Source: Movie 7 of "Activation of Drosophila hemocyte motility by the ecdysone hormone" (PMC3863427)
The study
The authors take hemocytes (blood cells) from Drosophila larvae and white pre-pupae, culture them ex vivo, and test whether the hormone 20-hydroxyecdysone and its receptor EcR affect their shape, movement and cytoskeleton.

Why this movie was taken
It tests the role of the receptor. Hemocytes from early third-instar larvae express a dominant-negative receptor, UAS-EcRB2(F645A), under a hemocyte-specific GAL4 driver (He_GAL4 in the movie legend; the main text says HmL_GAL4). They were incubated with ecdysone for 3.5 h, then filmed. Cells are on a collagen IV matrix. Single panel, transmitted light (called bright field), no fluorescent marker. Stated rate is 1 frame per 15 s; the printed clock runs from 00:00 to 20:00 (min:s). Some frames in the file are repeats. Scale bar 10 µm.

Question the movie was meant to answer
How do the shape, cell edge and position of these ecdysone-treated hemocytes behave over 20 min when they express the dominant-negative receptor?

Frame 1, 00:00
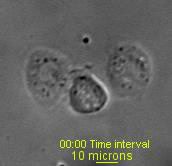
These are Drosophila larval hemocytes, most likely plasmatocytes, the macrophage-like cells that engulf debris and patrol tissues. On collagen IV, such cells grip the matrix through integrins, and actin polymerisation pushes out a thin lamella while myosin pulls the edge back. At the onset of metamorphosis, rising 20-hydroxyecdysone acts through EcR, a nuclear receptor working with its partner Ultraspiracle, to change gene expression; in other work this hormone pulse makes hemocytes more motile and phagocytic, and dominant-negative EcR blocks that change (PMC3812043). Here the hormone is present, but the hemocytes should carry EcRB2(F645A). The F645A change leaves a receptor that cannot activate targets and competes with normal EcR, though in work on the B1 form only when it was in excess (PMC3415445). The movie therefore asks which shape and edge behaviours persist when that response is impaired.

After 3.5 h in ecdysone, two hemocytes are well spread, each about 20 µm wide and 26 µm long, with a smooth, thin margin surrounding a granule-rich body; the pale area ringed by granules in one is probably its nucleus. Between them a third hemocyte, about 17 µm wide, is rounder and thicker, as its strong contrast suggests. Its steep, bright flank and the curved folds just beyond its top may be raised membrane, perhaps ruffles, although the folds could belong to the neighbour it touches. None shows long protrusions or an obvious migratory front, but one frame cannot reveal movement.

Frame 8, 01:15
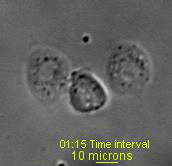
The rounded hemocyte is remodelling its edge where it meets one spread neighbour, while its body stays in place. By 00:15 the loose fold at its shoulder has sharpened into a line running down along the contact. Over the next 30 s this line draws in by a few micrometres and gathers into a compact, dark knob, which persists to 01:15. The neighbour keeps a continuous thin margin beside it, so the fold probably belonged to the rounded cell.

This looks like a weakly attached lamella lifting and folding back as a ruffle: actin pushes the membrane out, and where integrin grip is poor, actin flow and myosin probably pull it in. Contact with the neighbour could trigger the withdrawal, as in embryonic hemocytes, but a bleb is also possible. Such fast remodelling needs no new transcription, so cells with impaired EcR could still do it. Both spread cells hold their outlines; the clearer presumed nucleus in the farther one may reflect focus.

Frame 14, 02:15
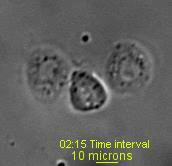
The rounded hemocyte is still cycling membrane at the shoulder beside its neighbour. The compact knob is drawn into the cell's outline, so by 02:15 a smoother rim borders that corner. As it withdraws, a short dark strand, about 3 µm long, appears across the contact by about 01:30–01:45, then thins. It may be a tether or retraction fibre left where the two margins stuck together, and its thinning suggests that link is giving way.

Just beyond the shoulder, a faint, wavy line lies about 3 µm outside the thick body by 02:15, barely hinted at by 02:00. This may be the edge of a thin lamella or ruffle pushed out by new actin assembly soon after the last fold collapsed, which would favour a ruffle over a bleb. The line is too faint to exclude a loose membrane strand or a fold from the neighbour.

The cell body does not follow, and there is no directed advance. Contractile cortical tension and limited integrin grip could keep it rounded while one edge remains active. Both spread cells stay anchored, with only small rearrangements of granules. Blocking EcR, if effective here, has not silenced local edge activity.

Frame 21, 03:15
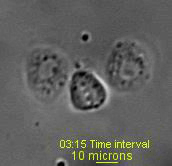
The rounded hemocyte's shoulder appears to be going through a second round of membrane folding. The faint, wavy line outside its body curls more tightly by 02:30, then gathers by 03:00 into a compact, dark knob that still sits about 2 µm beyond the thick body at 03:15. The first fold condensed in much the same way and over a similar time, so the repeat supports a ruffle more than a bleb: actin probably extends a weakly held lamella, whose free edge then crumples as actin flows rearward. Its position suggests a lamella too thin to see still links the knob to the cell, though the knob could belong to the neighbour or be shed membrane.

The thick body meanwhile rounds its shoulder, and the small dark strand bridging it to the touching neighbour disappears, perhaps because cortical tension has loosened that contact. None of the three hemocytes moves away, so membrane turnover here still produces no migration.

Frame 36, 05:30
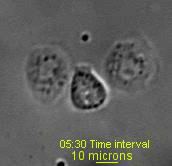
The rounded hemocyte is gathering its loose membrane into a single broad cap as the fold over its apex sinks back toward the body. A faint fold spreads from the knob across the cell's top at 03:30 and is still broken at 04:00. By 04:30 it forms a continuous arch reaching the steep flank, and by 05:30 the fold and knob have merged into a smooth cap, roughly 7–8 µm wide and 2–3 µm deep. This continuity makes shed membrane or a fold from the neighbour less likely. The fold travels inward by about 4 µm in roughly 1.5 min, between 2 and 3 µm/min, which is close to the rearward actin flow measured in embryonic hemocytes (3.2 µm/min, PMC4398973). Actin flow is therefore a good candidate for carrying a lifted ruffle back, while a bleb would usually inflate within seconds. The cap's outer rim holds its place after 04:45 rather than pushing farther out, and the body's base barely shifts, so this is edge remodelling without migration.

The spread hemocyte that does not touch this shoulder gradually extends its far margin outward by about 2 µm, while its granule-rich centre stays put, suggesting lamellar spreading. By 05:15 a faint dark fold lies along the newly extended edge. Expression of the dominant-negative receptor, if effective here, has not abolished protrusion.

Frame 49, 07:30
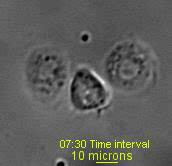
The rounded hemocyte is shifting its protrusive activity from the cap to its opposite side, so the cap did not become a lasting front. The cap narrows and merges into the tapered apex by 07:30. Meanwhile a small knob appears around 05:45–06:00 at the far end of the steep flank, facing the other spread cell, and by 07:30 gives way to a pale lobe about 2–3 µm deep. Just below it, a faint fold seen at 06:30 sharpens into a branched dark strand with a spur about 3–4 µm long. It may be a new ruffle or retraction fibre, or loose membrane.

Actin assembly has probably restarted here as the cap lost support, perhaps because competing fronts share actin regulators and membrane. The body becomes more triangular but barely moves.

The farther spread hemocyte is ruffling too. The edge it has just extended bears a dark fold, about 8–10 µm long by 06:15–06:45, running along its outer margin; by 07:30 the fold's centre has crept roughly 3 µm along the margin, and it has moved slightly inward. A small spike rises and flattens higher on the same edge. The lamella has probably lifted where adhesion is weak, and the lifted stretch seems to shift sideways as well as rearward. Even with EcR presumably impaired, edges remain active without sustained polarity.

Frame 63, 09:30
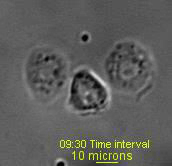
The rounded hemocyte is now pushing out membrane along its base, moving activity farther around its perimeter. The dark spur shortens through 08:15–08:45 while a faint fold appears beside it. By 09:15 that fold is a line about 8 µm long, lying some 2 µm outside the body, and the corner nearest the touching neighbour pushes out a small point with a pale rim. The spur's absorption near a broader fold favours a ruffle over a retraction fibre, which would probably stay pinned to the matrix. The flank lobe thins to a rim as the darker body bulges slightly toward it, so cytoplasm may have filled it.

The farther spread hemocyte carries its marginal fold around its edge. The fold's centre slides about 6 µm along the outer margin in these two minutes, fading behind and sharpening ahead, until by 09:15 it is a straight ridge roughly 8–9 µm long at the lower outer edge. Before it arrives there, a very faint lamella spreads outward by about 2–3 µm along the lower margin. A wave of actin assembly and adhesion loss travelling sideways could produce this sequence, although neighbouring stretches of membrane folding one after another would look similar. Neither cell body travels, so these short-lived protrusions still fail to become one migratory front.

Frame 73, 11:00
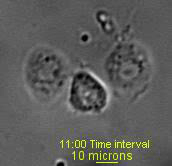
The rounded hemocyte is pulling in its basal membrane and may be restarting protrusion at its apex. The fold beneath its base breaks up and merges with the body from about 10:15, then the pointed corner blunts by 11:00, so this front lasted barely longer than the earlier ones. A faint tuft appears about 2–3 µm beyond the apex at 10:45 and sharpens by 11:00, near the site of the former cap. Actin is probably building another ruffle from membrane too thin to see, although the tuft could be loose material.

The farther spread hemocyte keeps its folded margin, but the ridge becomes thinner and wavier. It shifts inward by about 1 µm and only about 2 µm farther along the edge, so its sideways travel has slowed while rearward actin flow may still be drawing it in. The granule-rich centre stays anchored.

A refractile cluster travels toward this cell at roughly 1 µm/s, far too fast for crawling, so the medium is probably carrying a detached cell or fragments. Finer material runs ahead of it and lies close to the hemocyte's margin at 11:00, but no capture or engulfment is visible.

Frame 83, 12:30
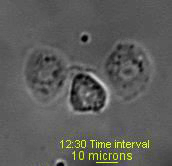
The rounded hemocyte is folding a new sheet of membrane over its apex, where the earlier cap was lost. The tuft spreads toward the touching neighbour by 11:30, crosses the apex as a wavy fold by 11:45, and is an arch about 12 µm long and 2–3 µm outside the body by 12:30. As it lengthens, the arch also sinks: its neighbour-side end moves inward by about 2 µm in a minute. This growth argues against loose material. Actin probably extended a thin sheet first, and rearward flow is now carrying its lifted fold back, as in the earlier apical folds. The arch meets the neighbour's margin, so that cell might contribute membrane. Meanwhile the rounded cell's base smooths and flattens without advancing.

The farther spread hemocyte's ridge moves inward, slides about 5 µm farther along the lower margin toward the rounded cell, and breaks up. A smooth, thin margin shows outside it again, but this edge begins to draw in with the fold rather than advancing, so the lamella there has probably flattened without gaining grip. The drifting cluster crosses this cell's edge at 11:15 and is gone by 11:45, leaving the outline intact: no lasting capture. All three cell bodies remain in place.

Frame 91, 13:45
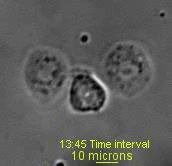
The rounded hemocyte is turning the arch over its apex into a second broad cap, much like the one at 05:30. The separate dark fold breaks up by 13:00 and settles closer to the body, while a smooth pale rim emerges outside it; by 13:45 faintly textured material fills the space between. Actin has probably flattened the ruffle into a lamella as the old fold flowed rearward. The thick body's tip holds its position beneath the cap while the adjoining flank straightens, so the cell is redistributing its edge rather than advancing. Cortical tension may be holding the body back.

The farther spread hemocyte loses the last trace of its ridge after about 13:00, once the fold has reached the lowest part of its margin. That margin then rounds up and draws in by almost 2 µm over the interval, so the lamella there was at best weakly anchored. The touching neighbour holds its outline. Repeated use of the same site hints at a lasting bias toward the apex, still without migration.

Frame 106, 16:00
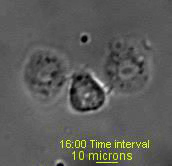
The farther spread hemocyte is now shifting its lamella from one side to the other, while the rounded cell's apical cap loses its smooth edge. Through this interval the spread cell's upper margin extends by about 3 µm, becoming angular with a dark fold at its inner corner by 14:30–15:00, while its lower margin withdraws by about 2 µm. Its presumed nucleus stays put, so actin growth on one side and adhesion release on the other are probably redistributing its edge rather than moving the cell; the two sides may share a limited pool of membrane or actin regulators. A round, vesicle-like body stands out near the upper margin, though a focus shift may contribute. The refractile knob at its outer corner by 16:00 could be a ruffle or drifting material.

The rounded hemocyte's apical fold settles onto the body by 15:00, leaving a ragged, faint rim and tufts at about the same reach as before. The end of that fold nearest the touching neighbour moves down between the two cells and shows as a short strand across the contact by about 15:15. At the same time, a knob forms at the lower end of the steep flank, then sharpens into a dark spur about 3 µm long, near the earlier one. This weakens a purely apical bias: its edge probably has at least two recurrently active sites.

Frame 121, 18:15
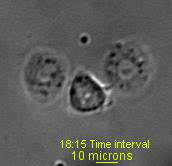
The rounded hemocyte is now protruding beside its flank while its apical edge becomes smooth again. Below the persistent spur, a faint fold appears outside the body by 16:30 and encloses a pale lobe about 3 µm wide, whose lower end crumples into a dark knob by 18:15. From about 17:00 the ragged apical rim re-forms a smooth, narrow cap, but it reaches no farther out than before, so this looks more like re-flattening than fresh advance. The spur has outlasted the earlier one and reaches the farther cell's margin, so it may be held by adhesion. On the opposite side, the strand to the touching neighbour slides down the contact and disappears by 18:15, leaving a narrow gap, yet the body still does not advance.

The farther spread hemocyte reverses its previous shift. Its upper lamella folds into a wavy ridge around 16:30–17:00, which moves inward by about 3 µm and smooths by 18:00, at a pace within the range of actin flow in embryonic hemocytes (PMC4398973). Meanwhile a faint lamella spreads outward by about 2–3 µm from its lower margin. This opposite change again suggests that the two sides compete for shared material, and the cell stays centred. Its refractile corner knob fades in place, favouring a ruffle over drifting material. Its darker granules and rounder presumed nucleus may partly reflect focus.

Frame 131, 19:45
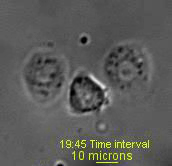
The rounded hemocyte is now withdrawing membrane on the side facing the farther spread cell while keeping its smooth apical cap. The spur shortens steadily from 18:15 to about 19:00 and is a stub by 19:45, no longer reaching the neighbour. If adhesion held it, that grip was brief, so my earlier suggestion looks weaker. The dark knob below it draws in by roughly 1–1.5 µm and the pale lobe narrows, probably as rearward actin flow reels in a poorly anchored ruffle. Meanwhile the base tilts as one corner rounds in and the opposite corner fills out, a small change of shape without translocation.

The farther spread hemocyte smooths its upper margin and shifts granules inward. Its lower lamella continues outward as a faint crescent until about 19:00–19:15, then becomes too faint to trace, through thinning, withdrawal or focus. After nearly 20 min, all three cells remain essentially in place: with EcR presumably impaired, edge turnover persists but yields no migration. This movie holds no cells with normal EcR, so the receptor's contribution cannot be read from it alone.

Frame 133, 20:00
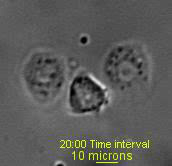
The hemocytes change little in this last 15 s. The rounded cell still gathers in membrane on the side facing the farther spread neighbour: the dark knob there becomes more compact and the pale lobe narrows slightly, which fits a ruffle collapsing as actin flows rearward. Its apical cap persists, and one basal corner sharpens as thin cytoplasm fills it, without moving the body.

A small round body appears in the gap between the apex and the touching neighbour, while a similar one below the rounded cell vanishes. If they are the same object, it moved about 30 µm, or 2 µm/s, so the medium probably carried it; a newly formed bleb is less likely because no connection to either cell is visible. No uptake is seen.

Over 20 min, these hemocytes repeatedly build and lose lamellae and ruffles without migrating. That fits an impaired ecdysone response, but testing it requires cells with functional EcR, with and without hormone.

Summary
These larval hemocytes anchor to collagen IV, presumably through integrins, while actin probably extends thin lamellae and rearward flow carries weakly held folds back. Ecdysone normally acts through EcR to change transcription over hours; edge turnover over minutes can run on existing machinery.

Two hemocytes stayed spread throughout. On the rounded cell between them, folds over the apex appeared and then sank toward the body at roughly 2–3 µm/min, near the actin flow of embryonic hemocytes (3.2 µm/min, PMC4398973). The first collapsed into a knob by 01:15, a second left a cap by 05:30, and activity moved to the flank (07:30) and base (09:15). Another apical fold (11:00–12:30) left a second cap (13:45), whose edge turned ragged by 15:00 and smoothed again by 18:15. A flank spur formed around 15:15 and retracted by 19:45.

The farther spread cell carried one fold about 16 µm around its margin, from the outer edge (05:30) to the lower edge (about 13:30). It then extended its upper edge while the lower withdrew (13:45–16:00), and reversed this (16:30–19:00). No cell migrated or visibly engulfed anything.

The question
The movie describes these cells clearly but only partly tests the receptor. Shape: two cells stay spread, while the third changes from rounded to roughly triangular without spreading (00:00, 11:00, 20:00). Edge: folds, caps and spurs turn over within minutes, the spurs only 3–4 µm long, with no lasting front. Position: once field drift of up to about 1 µm is removed, the bodies shift by less than about 1 µm.

The paper's control movie, with hormone but no driver, looks different: one of its two cells repeatedly sends out branched strands of about 7–12 µm and swings between spindle and rounder shapes. Its cells also travel little in 20 min, so the contrast lies in protrusions and shape more than in migration. Untreated wild-type larval hemocytes stay compact or flat with short spikes, closer to the cells here. This fits an impaired ecdysone response. The films hold few, selected cells, and nothing reports receptor activity; F645A receptors worked only in excess when tested in the B1 form (PMC3415445).

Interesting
1. The farther hemocyte's fold travels sideways around about a quarter of its margin in 8 min (05:30–13:30), roughly 2 µm/min, while drifting inward. A lateral wave of actin assembly or adhesion loss could drive it. The travel is clear, the mechanism a guess. Image F-actin with tagged talin, and block Arp2/3 acutely.

2. The same cell's upper and lower edges move in opposite directions twice (13:45–16:00, 16:30–19:00), suggesting competition for membrane or Rac. Moderate confidence, because the extending edges are faint and focus shifts slightly. Track a Rac sensor, then activate Rac locally and see whether the opposite edge withdraws.

3. Two hemocytes spread while one stays thick under the same hormone. Uneven dominant-negative expression could explain this, but flat and thick cells also lie side by side among untreated wild-type larval hemocytes, so maturity or attachment history may suffice. Measure driver reporter, EcR target expression and a viability dye cell by cell against spread area.

